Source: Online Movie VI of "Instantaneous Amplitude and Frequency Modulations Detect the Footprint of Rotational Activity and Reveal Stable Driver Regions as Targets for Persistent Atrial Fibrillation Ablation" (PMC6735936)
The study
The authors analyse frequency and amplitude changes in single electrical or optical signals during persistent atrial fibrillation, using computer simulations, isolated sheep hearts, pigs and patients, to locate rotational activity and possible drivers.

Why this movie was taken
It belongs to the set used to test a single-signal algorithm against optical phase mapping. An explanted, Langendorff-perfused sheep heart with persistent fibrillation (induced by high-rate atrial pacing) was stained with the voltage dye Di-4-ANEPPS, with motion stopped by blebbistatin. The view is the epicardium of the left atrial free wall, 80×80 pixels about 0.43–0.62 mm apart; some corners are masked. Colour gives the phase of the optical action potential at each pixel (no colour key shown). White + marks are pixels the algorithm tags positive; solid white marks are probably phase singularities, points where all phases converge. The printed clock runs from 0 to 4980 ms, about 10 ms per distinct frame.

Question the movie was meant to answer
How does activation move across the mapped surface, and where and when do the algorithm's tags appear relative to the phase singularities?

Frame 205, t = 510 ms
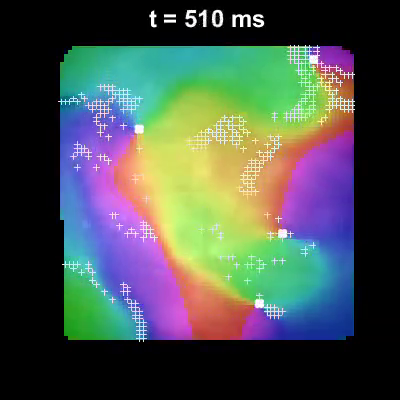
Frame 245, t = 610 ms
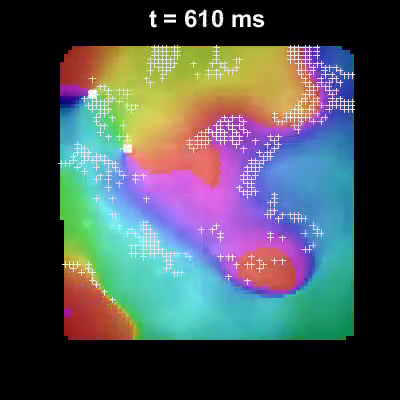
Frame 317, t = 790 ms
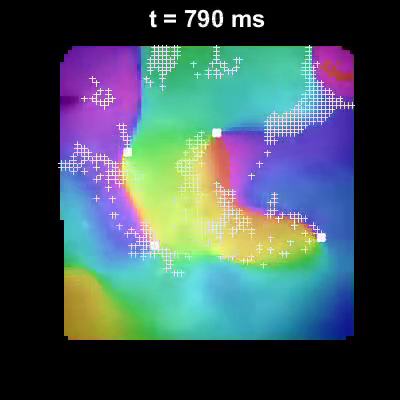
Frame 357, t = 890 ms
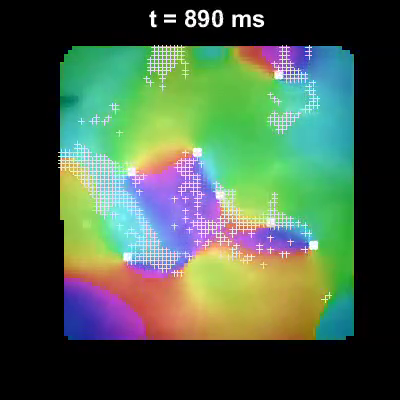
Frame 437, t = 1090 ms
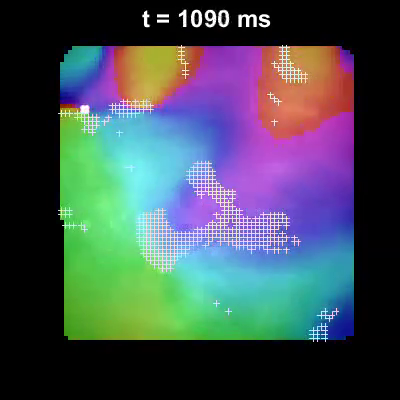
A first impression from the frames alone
The upper-lateral pivot returns in at least five separate episodes and looks clockwise each time. Singularities near this place at about 510, 790, 1280, 2960-3130 and 4080-4480 ms all show the same order of phases around the core, so all turn clockwise. They come from circuits the notes describe separately. The main pivots near the opposite upper corner (2280-2480 and 4080-4440 ms) turn counter-clockwise, so in these episodes activation descends between the two sides. Random wavebreak should give mixed handedness. A fixed handedness probably means waves arrive repeatedly from one direction (the upper border) and shed their ends at a fixed feature. The inflow would then be upstream and the pivots secondary. Opposite-handed partners do appear briefly nearby, so the bias applies to the longer-lived pivots.

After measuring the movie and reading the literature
Left-side pivots in fibrillation nearly always turn clockwise
In a five-second recording of one fibrillating sheep atrium, rotation points that kept re-forming along one strip turned clockwise in all seven visits, probably because waves beside the strip nearly always ran the same way.

During fibrillation in this sheep atrium, the end of a broken wave repeatedly curls around a strip of tissue at the upper left of the map, and in seven of seven visits longer than 50 ms it curls clockwise. The first reader's observation holds. I recovered phase from colour, recomputed each singularity and its sign, and matched them to the authors' marks. The clip is Movie VII, sheep 3. At the site, clockwise singularities fill 179 frames and counter-clockwise ones 13. Across the map the two hands are nearly balanced, and the main upper-right pivots turn the other way, although clockwise ones also occur at the right edge.

The place is a strip: two pivots travel along or into it. Visits last half a turn to three and a half turns. They come from one recording and are not independent; a null that flips handedness in 500 ms blocks and picks its own best site gives p = 0.04.

The interpretation is partly right, and its deciding test, pacing from opposite borders, cannot be run here. Downward flow beside a clockwise pivot follows from geometry. The useful question is what waves do without the pivot: medial of the site they still run downward in 96% of 186 remote frames. Flow reverses only twice. In those 35 frames the wider upper-left region holds 13 counts of each hand, against 251 and 80 otherwise. Bias is lost, not inverted.

In five hearts, local circulation measured before a pivot formed had its sign in 66 of 96 tracks; predictors taken elsewhere in the same movie scored 47%. Against this, excluding a wider surround lowers the score to 52 of 82, and in this movie away from the studied site the rule is weak, 21 of 37 with all frames. So prevailing flow is a likely influence, moderate in size. Cause is inferred.

Two parts fail. The stream does not consistently enter at the upper border: traced upstream, it begins inside the map in 391 of 499 frames. And a fixed structural feature is unproved: without pivots the gradient along the strip is unremarkable.

Fixed handedness is not universal: a trend in sheep 2, absent in sheep 5, untestable in the other two.

The source paper's figures show arrows and unsigned maps, and I found no handedness analysis. Recurrent sites with signed singularities are known in dog atria, and wave ends come in opposite-handed pairs. What remains new is comparing handedness at a recurrent site with the flow recorded in its absence, within a limited search.

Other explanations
1) Chance or one persistent state counted seven times (about 20%). For: one 5 s recording, site chosen after viewing, slowly varying flow, the flow rule weak elsewhere in this movie (21 of 37). Against: p = 0.04 with best-site selection built into the null.

2) Geometry only (about 10%): a CW pivot must have downward flow on its right. Against: 96% downward in remote pivot-free frames; earlier-frames prediction 66 of 96 with mismatched control at 47%. For: the score falls to 63% with wider exclusion.

3) Fixed structure that selects handedness whatever the inflow. Untestable without anatomy; loss of bias in two reversed spells argues weakly against. May coexist with the best explanation.

4) Autonomous anchored rotor driving the field. Against: drift along the strip, 0.5-3.5 turns, downward flow continuing without it. An intramural or off-map rotor is not excluded.

5) Phase artefact in low-amplitude strips. Some short CW-CCW pairs on the line look like this. Against for long episodes: isolated pivots with full colour wheels, matching the authors' marks, sign counts similar at ring radii 8-14 px. A fixed dark notch at the left edge, also in other movies, is about 0.2 field widths away.

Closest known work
Nearest opened: PMC6251188 (passages): optically mapped canine AF with singularities plotted by chirality, preferred singularity sites near pulmonary-vein junctions and preferred wave-origin sites. Same: recurrent sites, signed singularities. Differs: in the passages read, no handedness by site and no link to inflow. What is left as new: handedness at a recurrent site compared with the wave direction measured when no pivot is there.
PMC6735936 (opened, source): same movie, maps unsigned.
PMC7069398 (passages): direction vectors and rotational drivers, mostly VF; no test in those passages that direction predicts handedness.
PMC13686894 (passages): simulations; every open wave has two ends of opposite chirality, which gives the CW-left, CCW-right geometry. No tissue site bias.
Shedding of wave ends at obstacles is known to me from memory, not opened here.

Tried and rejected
Global handedness bias: rejected (25 CW v 19 CCW long tracks). Fixed handedness as a general rule: rejected in sheep 5 (20 of 39 pairs), untestable in sheep 1 and 4. Upper-border inflow: not supported. Stationary pivot: rejected. Handedness flip under reversed flow: not seen (13:13). Flow rule elsewhere in this movie: weak (21 of 37). Flow rule in Movie V: 0-1 of 3 with all frames but 3 of 3 with earlier frames, uninformative. Permanent block line: weak. Duplicated frames or faulty marks: rejected. Anatomy: no data.

